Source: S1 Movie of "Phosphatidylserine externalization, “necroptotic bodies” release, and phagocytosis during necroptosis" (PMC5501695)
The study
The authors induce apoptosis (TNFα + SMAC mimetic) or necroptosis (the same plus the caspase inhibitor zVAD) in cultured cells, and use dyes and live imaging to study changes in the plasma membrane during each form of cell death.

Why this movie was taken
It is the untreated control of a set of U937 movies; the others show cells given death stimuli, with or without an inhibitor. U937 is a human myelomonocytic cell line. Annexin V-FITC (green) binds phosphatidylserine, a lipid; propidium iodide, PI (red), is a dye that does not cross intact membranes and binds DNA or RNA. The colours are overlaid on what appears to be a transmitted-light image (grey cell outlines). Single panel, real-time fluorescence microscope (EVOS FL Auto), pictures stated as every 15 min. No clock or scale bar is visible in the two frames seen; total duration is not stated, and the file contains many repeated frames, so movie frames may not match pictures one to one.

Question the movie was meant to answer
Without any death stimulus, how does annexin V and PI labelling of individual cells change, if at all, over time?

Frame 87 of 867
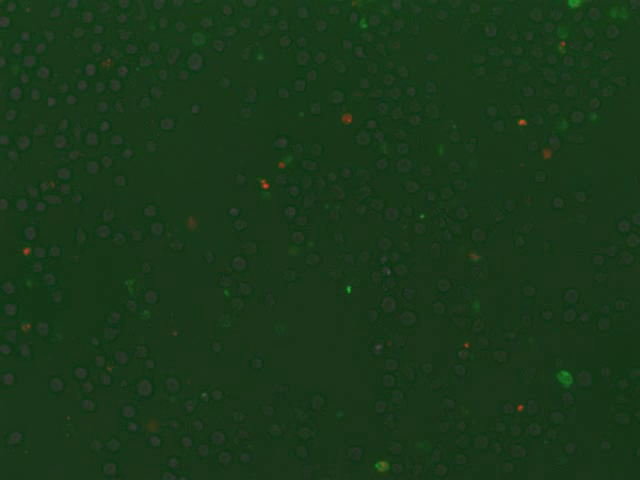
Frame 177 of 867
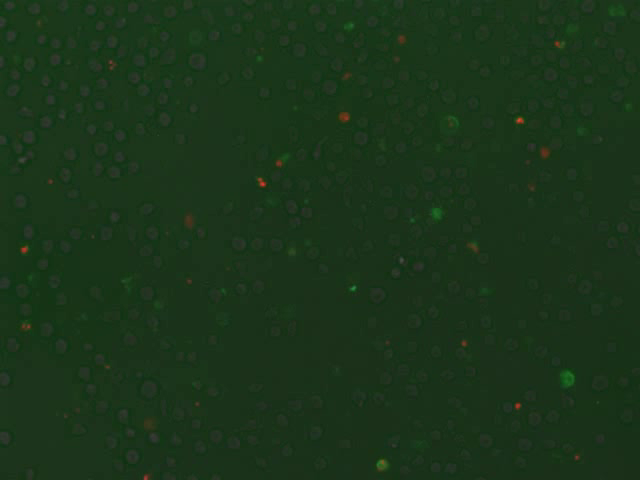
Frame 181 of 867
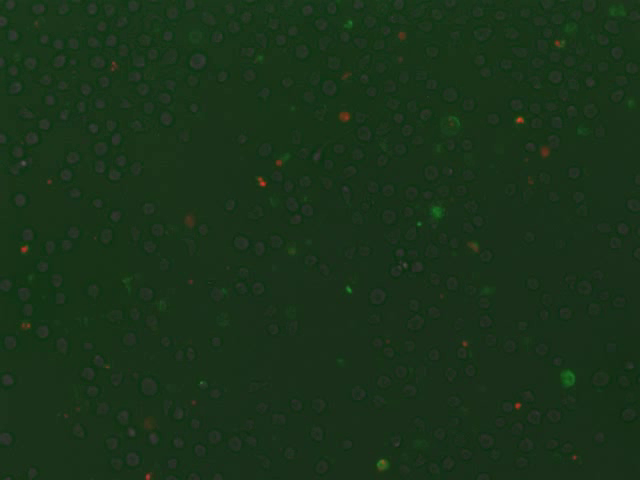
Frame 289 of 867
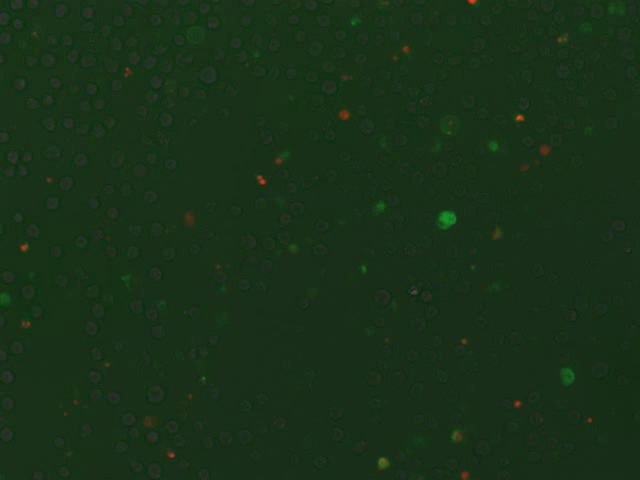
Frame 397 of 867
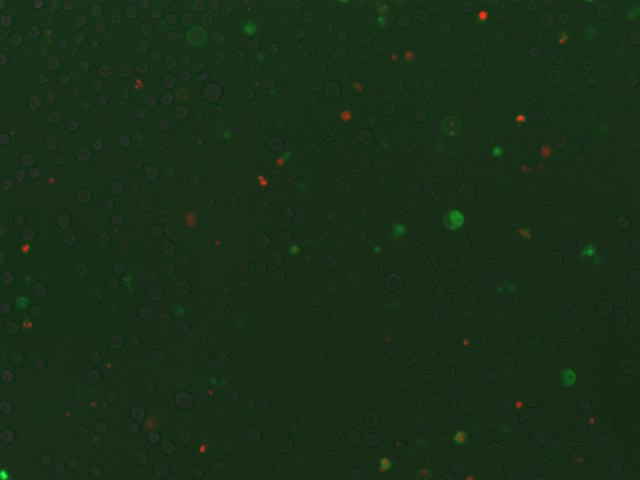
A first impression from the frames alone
Cells become beaded well before annexin V binding is detectable. Seen and recorded in the notes: beaded outlines precede annexin V by about an hour to several hours in several independent cells. Established knowledge: phosphatidylserine exposure is usually treated as an early apoptotic event close in time to blebbing. Inference: blebbing machinery may be activated before scrambling in spontaneous death. Alternatively, annexin V may be limiting or the cell may lie out of the fluorescence focal plane. Recurrence in one untreated field makes a chance overlap with debris less likely.

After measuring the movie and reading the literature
Some dying cells bead before annexin V sticks
In one untreated culture, about 6 of 13 newly dying cells that I could inspect turned into clusters of beads before annexin V, a dye for a dying cell's surface, became detectable; the delay was probably tens of minutes, not the several hours the stated picture interval implies.

No automatic measure confirmed this finding in the untreated movie; it rests on unblinded inspection. Two bead scores failed to separate future annexin-positive sites from controls convincingly, and at six named cells the second score rose in only two.

By eye, 6 of 13 inspected onsets show a cluster of beads before any visible green, four clearly. The upper-edge cell is intact, then beaded for about 13 pictures, then green in place. The body that becomes the capped cell is beaded by about frame 75-85 and green near 155-165. The left-of-centre cell shows the order with a shorter lag; the lower-edge cell is marginal. In the six named cells measured, local green before detection was 0.0-1.3, against 5.0-32.7 after. The capped cell is not among them because a green particle lies beside it.

The hours need correcting. The caption states 15 min per picture, but distinct pictures come every five file frames, implying about 43 h. Fig 1F panels at 1.5, 3 and 4.5 h match rotated apoptosis-movie frames near 300, 450 and 595, or about 3 min per picture. If the control shares that clock, which is inferred, lags are about 18-48 min.

Under an apoptotic stimulus the order repeats for the population: fragmented, annexin-negative cells are common by frame 300, and annexin rises mainly after 400. Individual cells there were not linked. In necroptosis annexin appears on smooth swollen cells. The inhibitor movie is unresolved. So 1 of 3 opened movies repeats it.

The mechanism is untested. Blebbing before lipid scrambling fits, but so does annexin that binds late: live labelling depends on calcium, cells were cultured in RPMI, background green falls, and early signals can be blurred. Necroptotic cells showing faint annexin before threshold argue weakly against a blind assay. No caspase or independent PS readout exists for these cells.

The paper does not discuss this order in the passages read, although Fig 1F shows annexin-negative fragmented cells at 1.5 h. The nearest opened paper, PMC10563152, already reports annexin V as late and inconsistent relative to apoptotic bodies, missing 70% of events. What remains is a small further case in untreated U937 cells, and a caution about annexin timing and the movie's stated clock.

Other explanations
1. Assay-limited annexin (low calcium, weak early PS, falling free annexin): contributes ~50%; sole cause ~25%. For: background green falls 42 to 17 in S1, though bleaching or display cannot be separated; extra calcium improved live labelling in PMC5261025; cells are cultured in RPMI (lower calcium than DMEM is established knowledge; imaging medium not found). Against, weakly: S3 cells show 3.5-5.5 green units in the 10-2 pictures before threshold, S1 sites 1.4-2.7, so faint annexin is recordable. A slower S3 ramp could give the same difference.
2. Focus: ~15% as main cause. For: early green is blurred and later sharpens. Against: near-zero integrated green in the bead phase.
3. Debris overlying a later-labelled cell, or wrong identity between pictures: ~15%. Against: the upper-edge site goes from intact to beaded to green. For: cells drift and tracking before onset was at a fixed site.
4. Compression hiding faint green: can delay onset by a few pictures, ~10% as main cause; faint blocks are seen from about -4.
5. Caption clock wrong: ~85% that durations at 15 min per picture are inflated about fivefold.

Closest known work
PMC10563152 (opened), nearest: time-lapse of human melanoma cells in nanowells; annexin V is an inconsistent and late indicator, and 70% of apoptosis events found from apoptotic bodies were not detected by annexin V. Same: bodies without or before annexin. Left as new: the same order in a few untreated U937 cells, with an approximate lag.
PMC5261025 (opened in part): live annexin imaging; calcium changes labelling intensity. Supports the assay rival.
PMC4490561 (not opened, abstract only): beads-on-a-string protrusions in apoptotic monocytes; annexin order not checked.
PMC7210108 (not opened): beaded apoptopodia of monocytes.
PMC2653547 (not opened): membrane voltage changes annexin V binding to exposed PS.

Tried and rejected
Two automatic bead scores did not support the visual reading in S1: at the 6 named cells measured the rank rose in 2, was flat in 1 and fell in 3. In a check TS events did not exceed random sites either; only the a check rank separates TS from TSZ (p=0.006). The earlier count of 7 was cut to 6: the lower-edge cell's lag is at most about 5 pictures. The capped cell was removed from the quantified green claim. The 15-min clock was rejected from Fig 1F frame matching. The transmitted image is lost around f649, which falls inside the left-of-centre cell's bead interval. Blinded re-scoring was not done.

